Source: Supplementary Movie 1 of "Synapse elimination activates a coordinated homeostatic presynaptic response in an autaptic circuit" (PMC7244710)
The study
The authors grow single rat superior cervical ganglion neurons (from P0 to P2 pups) on collagen microdrops without glia, so each cholinergic neuron forms synapses onto itself (autapses). They expose such single cell microcultures to p4.2, a peptide from the glial protein SPARC, and study how the synapses respond.

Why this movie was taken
It is part of the basic description of the calcium imaging method. The neuron expresses SyGCaMP6f, the calcium sensor GCaMP6f fused to the synaptic vesicle protein synaptophysin, to report presynaptic calcium. The grey image shows ΔF/F0, the relative change in fluorescence. The cell was recorded by whole-cell patch clamp at the same time and given 5 stimuli at 20 Hz; a mark at top left indicates the stimulation period. No peptide treatment is stated for this cell. A title card comes first. The recording lasts 3 s; each image averages 5 frames taken at 40 Hz (about 125 ms). No scale is stated for the movie.

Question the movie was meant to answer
Does the SyGCaMP6f signal change around the stimulation, and if so where and with what time course?

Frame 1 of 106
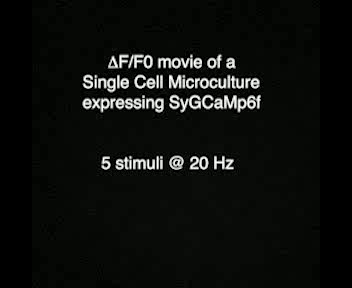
A single sympathetic neuron from the rat superior cervical ganglion, grown alone on a collagen microdrop without glia, has only itself as a target, so its axon forms cholinergic autapses on its own soma and dendrites. In such neurons, an action potential evoked at the soma invades the axon and opens voltage-gated calcium channels (largely N-type in sympathetic neurons) at the varicosities. The calcium that enters triggers vesicles to release acetylcholine, which acts on the neuron's own nicotinic receptors, so one patch electrode can both drive the cell and record its synaptic response. Calcium is then buffered, pumped out or sequestered, and the terminal returns to rest.

SyGCaMP6f rides on synaptic vesicles with its sensor facing the cytosol, so it should report calcium mainly where vesicles cluster. Five stimuli at 20 Hz span about 200 ms from first to last, and each image averages about 125 ms, so the movie can test for a summed presynaptic rise and its decay, but not separate the calcium entry of each spike.

The neuron's state can hardly be judged yet, because the title confirming the sensor and stimulus covers the field. A very faint, broad brightening lies behind the text around the lower middle, so the recording may already be running underneath. Because ΔF/F0 shows change from baseline, a resting neuron should look nearly dark even where terminals are rich in sensor.

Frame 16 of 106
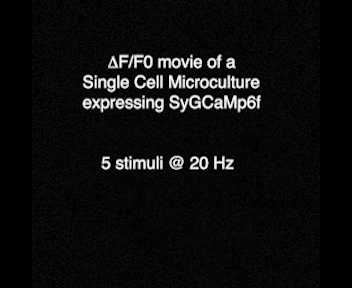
The neuron is probably already being recorded, at rest, beneath the title. The field behind the text is replaced by an independent noise image every five frames, and the grain is weaker around the lower middle than toward the edges, as expected where a sensor-rich cell gives high F0 and so a quieter ΔF/F0.

The faint broad brightening seen there at the start fades over these images to almost the level of the surround, with no bouton-sized spot flickering. Bleaching of the sensor as illumination begins is the likeliest cause of so small and smooth a decline. Recovery from earlier activity is also possible. No local calcium rise at a varicosity is visible, although the text hides much of the cell and heavy compression could hide small events.

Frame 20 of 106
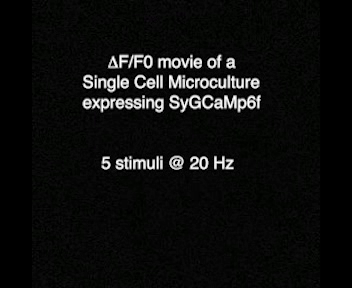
The neuron shows no new event in this short interval. One averaged image seems to be held beneath the title, and the area where its grain is quietest is no brighter than the empty field. These frames probably belong to the resting baseline, not to a delay before the recording, but the text still hides too much of the cell to check its varicosities one by one.

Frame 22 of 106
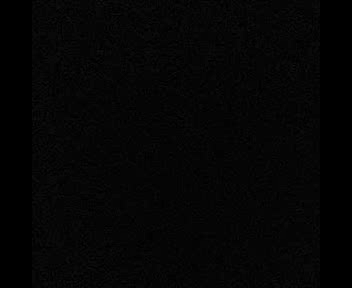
The neuron is in resting baseline as the title lifts: no stimulation mark is present, and no soma, neurite or varicosity brightens. In that state, calcium channels are mostly closed, pumps and exchangers hold cytosolic calcium near 100 nM or below in typical neurons, and vesicle-bound GCaMP6f stays close to its baseline, so ΔF/F0 is near zero however much sensor a bouton contains.

This is probably a recorded image and not a blank transition. Its grain is new and is clearly weaker over a broad central and lower area, which is also slightly darker than the surround. High resting fluorescence would quieten ΔF/F0 there. The slight darkness continues the slow decline seen beneath the title, probably bleaching, and should not be read as a fall in calcium.

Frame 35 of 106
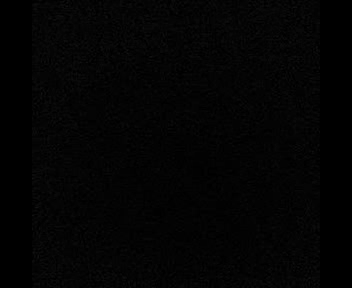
The neuron is at rest, its terminals near baseline calcium before the stimuli arrive. No stimulation mark has appeared, and no bouton-sized spot or neurite brightens across these images. If varicosities have spontaneous calcium rises, they are too small to detect here. Single spontaneous spikes or small local releases could still be lost in the averaging and compression.

The area of weak grain now stands out over the centre and lower part of the field, which supports a sensor-rich cell lying there with high F0. It also goes on darkening by a couple of grey levels, more than the surround does. This continues the smooth decline that began beneath the title, so slow bleaching of the sensor is the likeliest cause, and it is not evidence that calcium fell.

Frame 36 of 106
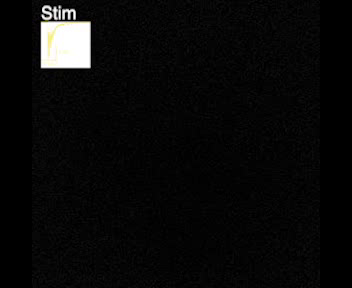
The neuron is now marked as being driven through the patch electrode, but its terminals show no SyGCaMP6f rise yet: the stimulation mark has appeared, while no varicosity, neurite or soma stands out from the dark ΔF/F0 field. The mark's arrival supports reading the preceding noise-only frames as a resting baseline.

If spikes have begun, conduction and calcium channel opening should take only milliseconds, so they would not hide a response for long. More probably, this image covers the very start of the train or just before it. GCaMP6f needs tens of milliseconds to brighten after a spike, and averaging over about 125 ms would dilute a rise that began late in the window. Failure to spike, or calcium entry too small to detect, cannot be excluded.

The inset shows a downward deflection with a slower, curved recovery, probably the patch recording of the summed autaptic response. It is too faint to count five events, and being displayed whole, it does not time this image.

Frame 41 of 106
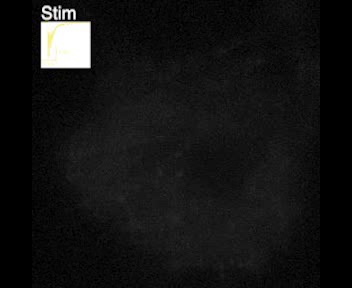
The neuron's stimulated spikes are now probably reaching its axon and letting calcium in: SyGCaMP6f rises for the first time, within about one or two averaged images of the stimulation mark. The rise fills a broad patch with irregular edges while the outer field stays mostly dark, which argues against a lamp flicker and makes failure to spike, left open at the mark's arrival, unlikely.

Many varicosities seem to respond together, as expected when one spike invades all branches of an axon. Only a few faint spots, beside a darker rounded area, could be single boutons. The rest is a haze, probably out-of-focus light from a dense web of neurites plus some sensor outside vesicle clusters.

The darker area may be the soma, where sensor in transit would raise F0 and calcium may rise less or more slowly than in thin terminals. Its identity is a guess. The signal is still weak, so early summation during the train is likely, but the peak cannot be judged yet.

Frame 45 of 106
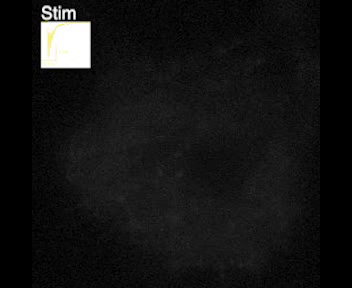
The neuron shows no further calcium change here: its SyGCaMP6f signal keeps the weak, broad rise seen at frame 41, with the same few bouton-like spots beside the darker rounded area. This should not be read as a plateau in which calcium entry balances removal. Even the fine pattern within the haze is largely preserved, so these frames are probably one averaged image held on screen, and the small differences in grain come from re-encoding.

The neuron has therefore probably not advanced through its train in this interval, and the weak rise remains a single sample from early in the response. If calcium from successive spikes is summing faster than buffers, pumps and mitochondria clear it, the next distinct image should be brighter, most clearly at varicosities. A fall instead would mean that the response was already near its peak.

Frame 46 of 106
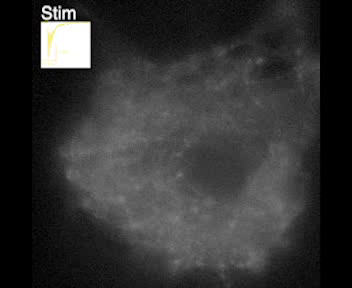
The neuron's terminals are now filling with calcium faster than they clear it: SyGCaMP6f rises several-fold across the whole arbor in a single step, as predicted if calcium from successive spikes sums. The abrupt step after unchanged frames supports the held-image reading, so it separates two consecutive samples about 125 ms apart and is not an instantaneous jump. GCaMP6f's slow brightening and its cooperative calcium binding probably steepen the rise, so a several-fold signal need not mean several-fold more calcium.

Bouton-sized spots now stand out along the arbor's edge and beside the dark rounded area, probably varicosities, some of them perhaps autapses onto the soma. The haze between them brightens too, consistent with spikes invading most branches of a dense, partly out-of-focus axonal web.

The rounded area, more convincingly the soma now, rises less than its surroundings. High resting fluorescence or a large volume diluting calcium entry could explain this, and some of its rise may be light from overlying neurites.

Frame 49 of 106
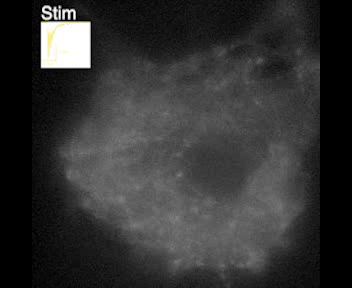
The neuron's presynaptic calcium cannot be followed any further in this interval: the strong SyGCaMP6f signal reached at frame 46 stays the same across the arbor, at the bouton-like spots and in the dimmer presumed soma. Since even the fine pattern in the haze is kept, this is probably the same averaged image still on screen, so it shows neither a calcium plateau nor a slow decay.

The mark's appearance, the first rise and the large rise came five movie frames apart, which suggests one new image per five frames. If so, this is the third sample since the mark appeared, and the roughly 200 ms train is probably near its end or just over. A further rise in the next sample could still come from late spikes or from GCaMP6f lagging behind calcium. A fall would suggest that entry has stopped and that extrusion and uptake now dominate, seen through the sensor's slow calcium unbinding.

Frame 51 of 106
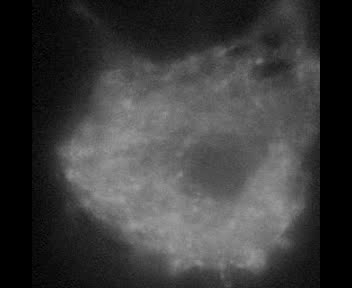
The neuron's terminals reach their highest SyGCaMP6f signal so far just as the stimulation mark disappears, so the reported calcium response outlasts the marked period. The arbor brightens by roughly a third, a much smaller proportional gain than the previous step. This need not mean that calcium is still entering: the previous image averaged over a rising phase, and GCaMP6f lags behind calcium. Extra spikes driven by autaptic excitation, or calcium release from internal stores, are possible but not shown.

The haze has gained more than the bouton-like spots. The brightest spots already had about 30% of their present excess over the haze at the first rise and 85% in the previous sample, when the haze had only about 17% and 73% of its present level. Those varicosities may have responded early and be levelling off, or their sensor may be starting to saturate, while calcium reaches sensor outside vesicle clusters. Out-of-focus light could also mask them.

The presumed soma brightens by the same proportion but remains dimmer. A faint process leaving the arbor is clearer, though the label partly hid it before. Only a fall in the next sample would establish this as the peak.

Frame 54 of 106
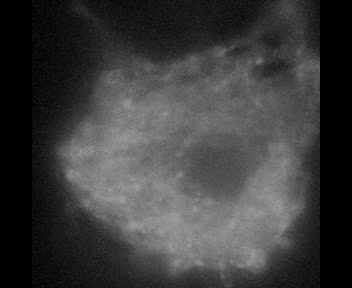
The neuron's presynaptic calcium shows no measurable change here: the SyGCaMP6f signal over the arbor, at the bouton-like spots and in the dimmer presumed soma stays at the level reached at frame 51. The fine pattern in the haze is also preserved, so this is probably the same averaged image still on screen, as in the earlier pauses. The interval therefore cannot show whether calcium is still entering or already being cleared, and it is not evidence of a sustained plateau.

With the marked stimulation over, the next distinct sample, due around frame 56 if the five-frame rhythm holds, should be more informative. If the spikes have stopped, a fall would be expected as pumps, exchangers and mitochondria remove calcium, although GCaMP6f unbinds slowly enough to delay the first visible decline. A further rise would instead point to sensor lag, late spikes or release from stores.

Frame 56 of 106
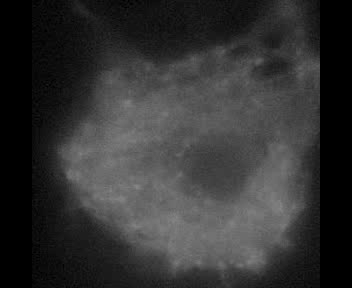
The neuron's terminals are now clearing calcium faster than it enters: SyGCaMP6f falls by about a sixth across the arbor in the first new sample after the mark disappeared. This makes the image that arrived at frame 51 the sampled peak and argues against strong continued firing or store release. The fall is far larger than the slow baseline decline seen before the stimuli, so bleaching cannot plausibly explain it. Once spikes stop, calcium channels close within milliseconds, so buffers, pumps, exchangers and mitochondria probably drive the fall, and GCaMP6f's slow unbinding makes it look slower than the calcium decline itself.

The haze dims somewhat more than many bouton-like spots, which stand out again at the presumed soma's edge and within the arbor. Those varicosities may hold more calcium or clear it more slowly, but less out-of-focus light would also unmask them. The presumed soma dims in step with the arbor, as it rose in step with it, so part of its signal may be light from overlying neurites. Most of the signal remains, so recovery has only begun.

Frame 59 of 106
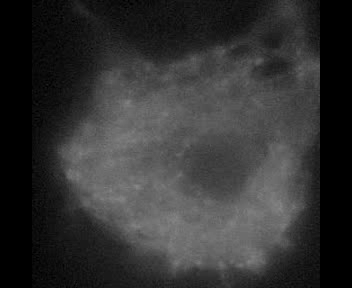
The neuron shows no new calcium change here: the SyGCaMP6f signal stays at the level it fell to at frame 56, in the arbor, at the bouton-like spots and in the presumed soma. The fine pattern is also kept, so this is probably the same averaged image still on screen. Clearance has not been shown to stall, and the interval says nothing about whether some varicosities recover more slowly than others.

The next distinct sample, due around frame 61, can start to show the form of the recovery. If the first step already showed the full rate, the arbor should lose about another sixth, a decay time constant of very roughly 0.65 s. A larger proportional loss is more likely, because the first step probably still included late calcium entry and sensor lag near the peak. A smaller loss would suggest residual calcium leaving buffers or mitochondria, and a renewed rise would point to further spikes.

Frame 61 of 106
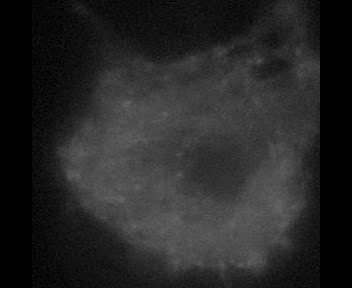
The neuron's terminals clear calcium faster in this sample than in the first one after the peak. SyGCaMP6f drops again across the whole arbor, by roughly a quarter of what remained, leaving about 60% of the peak. The smaller first step therefore probably still contained late entry or sensor lag, and the present rate corresponds to a time constant of roughly 0.4 s if display brightness tracks ΔF/F0. Such a decay probably combines calcium extrusion and uptake with GCaMP6f unbinding: in hippocampal boutons the same kind of sensor decays over about 280 ms after one spike, somewhat longer after trains, largely because of the sensor itself [PMC6477507]. Nothing hints at renewed spiking or a slow residual phase so far.

The presumed soma dims by a similar proportion, as at frame 56. Its matching time course fits light from overlying neurites, or calcium in the soma that rises and falls together with theirs.

Two bouton-like spots at the soma's edge persist while another within the arbor fades toward the haze. Varicosities may differ in calcium load or clearance, but focus and noise could produce such small differences. Recovery is still incomplete.

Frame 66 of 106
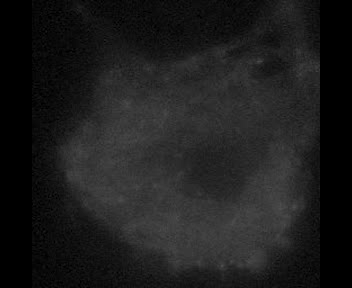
The neuron's terminals go on clearing calcium at much the same relative rate as in the previous sample. SyGCaMP6f falls across the whole arbor for a third consecutive sample, by a little over a quarter, leaving about 44% of the peak some 375 ms after it. Past the slower first step, this supports a single dominant decay of about 0.4 s, with no sign yet of a slow residual phase or renewed spiking. If late asynchronous release persists, the calcium driving it is too small or too local to show here.

The presumed soma dims by a similar proportion, which again suggests that some of its signal comes from overlying neurites.

The two bouton-like spots at the soma's edge, which had persisted at frame 61, now nearly merge with the haze, weakening the idea that those varicosities clear calcium more slowly. A spot beside the small dark gap in the upper arbor still stands out, as does one at the lower margin where a thin process leaves the arbor. The marginal spot has kept its full excess over the haze since the peak. These may be boutons with larger calcium loads or slower clearance, but the thinner haze around them could also make them easier to see.

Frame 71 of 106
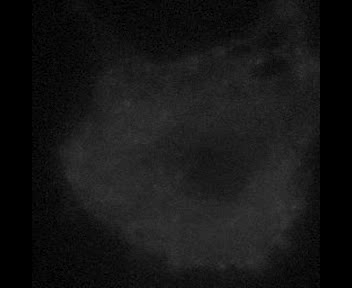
The neuron's terminals are still returning toward resting calcium, with no sign of a slow phase in the arbor as a whole. SyGCaMP6f falls across it for a fourth sample in a row, by a little over a quarter, leaving about 30% of the peak some 500 ms after it. That is close to what a single decay of about 0.4 s predicts. If mitochondria or buffers are handing calcium back to the cytosol, the amount is too small to slow the fall visibly, although a small slow residue would become clear only nearer baseline.

The spot beside the small dark gap, which stood out at frame 66, drops by almost half. It still exceeds the thin haze around it, but both now keep a similar share of their peak, which favours a larger calcium load or less haze over slower clearance there. The spots at the soma's edge are barely discernible. The spot at the lower margin, where a thin process leaves the arbor, differs: it keeps about 70% of its peak excess while the haze keeps 30%, so this varicosity may hold calcium longer or have had its sensor near saturation. The presumed soma dims in step, still below its surroundings.

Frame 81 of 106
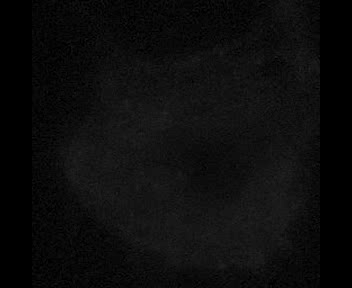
The neuron's terminals have now cleared most of the evoked calcium signal and are approaching rest, still without a visible slow phase across the arbor. SyGCaMP6f falls in two further samples, by nearly a third each time, leaving about 15% of the peak some 750 ms after it. A single decay of about 0.4 s predicts about 15%, so extrusion and uptake, filtered by GCaMP6f unbinding, still account for the recovery. A small residue released from mitochondria or buffers cannot be excluded, because the signal is now close to the noise and the display's black level.

The bouton-like spots at the presumed soma's edge can hardly be told from the haze, giving no support to a long-lasting calcium load at those varicosities. The spot at the lower margin, where a thin process leaves the arbor, is still distinct, with about half of its peak excess. It is falling now, but from a level it held for several samples, as a heavily loaded or nearly saturated varicosity would. The presumed soma remains dimmer than the arbor as both near baseline. No region brightens again, so there is no sign of renewed firing after the train.

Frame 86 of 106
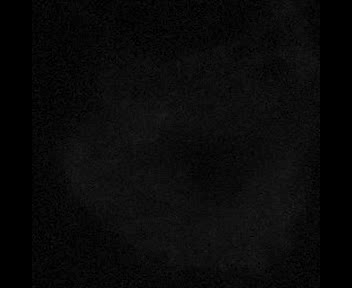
The neuron's terminals are almost back to resting calcium. SyGCaMP6f falls across the arbor in one more sample, by nearly a third, while the field outside changes little, so the loss belongs to the cell and is not a general dimming of the image. About 10% of the peak remains some 875 ms after it, close to the 11% expected from a single decay of about 0.4 s. Extrusion and uptake, seen through GCaMP6f unbinding, therefore still explain the recovery, although a small, slow residue could not be distinguished from noise at this level.

The last faint spots along the upper edge of the arbor have nearly gone, so most varicosities recover with their neighbours. The spot at the lower margin beside the departing process is the exception: it can still be made out, with about 40% of its peak excess. One broad side of the arbor's margin remains slightly brighter, perhaps because it has denser neurites. The presumed soma is still darker than its surroundings.

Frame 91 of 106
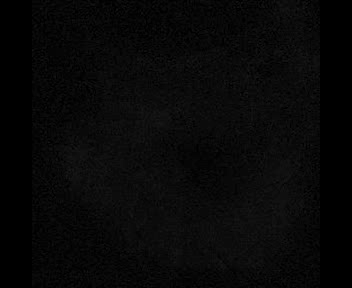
The neuron's terminals have lost more of their evoked calcium signal and are now very close to rest. SyGCaMP6f falls again across the arbor, to about 7% of the peak some 1 s after it, where a single decay of about 0.4 s predicts 8% remaining. The level is compatible with that, but it is too near black to rule out a small slow residue from mitochondria or buffers.

What remains still follows the arbor. With brightening, a faint signal persists along its margins, at the spot beside the departing process and in a patch near the presumed soma, while part of the soma is nearly black. This suggests a small residual signal in the neurites, as calcium or as sensor still unbinding it, with less left in the soma. The patch is too diffuse to call one bouton, and its larger initial rise could explain it as well as slower clearance. The marginal spot is a better candidate for a varicosity that recovers late, though it is now close to the noise. No region brightens anew.

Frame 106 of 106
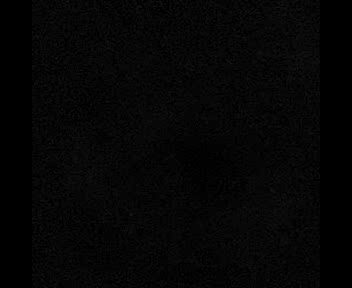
The neuron's terminals have returned to resting calcium, as nearly as this movie can show. SyGCaMP6f fades over three further samples until the arbor's outline almost dissolves into noise, with 2 to 3% of the peak left about 1.4 s after it, where a 0.4 s decay predicts roughly 3%. That time constant assumes 125 ms between samples. The patch near the presumed soma and the spot beside the departing process have also faded, so no varicosity is shown still holding calcium. A trace along the arbor's margin is too weak to separate from noise, and a small slow residue remains possible.

The presumed soma looks darker than the empty field, but it did so to the same degree just before the stimuli. It has therefore returned to its own baseline and has not undershot it. High resting fluorescence makes its ΔF/F0 quiet, and noisier empty field clipped at black looks brighter than it.

The evoked spikes thus produced a transient, arbor-wide calcium signal that rose over about three samples and then fell smoothly, without visible renewed firing. A substantial share was diffuse, so individual autapses were only briefly resolved.

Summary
A lone sympathetic neuron's axon forms cholinergic synapses onto itself. Spikes normally open calcium channels at its varicosities, and the calcium triggers acetylcholine release. Synaptophysin-linked GCaMP6f reports that calcium mainly near vesicles. Times assume 125 ms per distinct image, each held for five movie frames.

The recording probably already runs beneath the title. Up to the stimulation mark (frame 36) the neuron showed no transient, only a slow decline over the cell worth about 5% of the later peak, probably bleaching. SyGCaMP6f rose weakly one sample later (frame 41, about 125 ms), about fourfold more at frame 46, and peaked at frame 51 (about 375 ms), as the mark disappeared. Summed calcium entry from successive spikes and sensor lag probably both shaped this rise.

The signal then fell by about a sixth, and after that by a quarter to a third per sample, leaving about 44% at frame 66 and 2 to 3%, near noise, by frame 106, about 1.4 s after the peak. Buffering, extrusion and uptake, filtered by sensor unbinding, probably produced this recovery. In hippocampal boutons such a sensor itself largely sets a decay of about 280 ms after one spike [PMC6477507]. No renewed firing was visible.

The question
Yes: SyGCaMP6f changes around the stimulation, and the movie shows this clearly. The quiet baseline (to frame 36), first rise (41), sampled peak (51) and decay (56 to 106) show one transient that, after the first step, falls with a time constant of roughly 0.4 s.

Where calcium rises is answered only partly. The response covers the whole arbor and is about 30% smaller over the presumed soma, with nearly the same time course, but much of it is diffuse, and only some bouton-like spots stand out. The movie cannot resolve the five stimuli or exact onset. The 22 distinct images, counting those under the title, make about 2.75 s at 125 ms each, close to the stated 3 s, so the time scale should be right within about 10%. One untreated cell says nothing about p4.2.

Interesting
1. The arbor's signal is largely diffuse (frames 46 to 56), and the bouton-like spots lead it: at frame 41 they had about 30% of their peak excess, the haze 17% of its peak. Dense out-of-focus axons, or sensor outside vesicle clusters, could explain the haze; early calcium entry at boutons or sensor saturation there could explain the lead. I am confident of the pattern, not the cause. Confocal imaging with a vesicle or active zone marker would test this.

2. The rounded dark area brightens less than the arbor but rises and falls in step with it, and it ends as dark, relative to the empty field, as before the stimuli. It is probably the soma, with high F0 making its ΔF/F0 small and quiet and overlying neurites lending it some signal; weaker calcium entry is possible. Confidence is moderate. Raw fluorescence, a cell fill and a cytosolic calcium dye would separate these.

3. One spot at the lower margin, where a thin process leaves the arbor, outlasts its neighbours: it keeps its excess to frame 66 and about half of it at frame 81, when the arbor keeps 15%. Spots at the soma's edge fade with the haze. A larger calcium load, sensor saturation or slower clearance at that varicosity could explain it. I am fairly confident that it persists, not why, from one trial. Repeated trials with faster confocal imaging would test it; mitochondrial labelling could then address clearance.

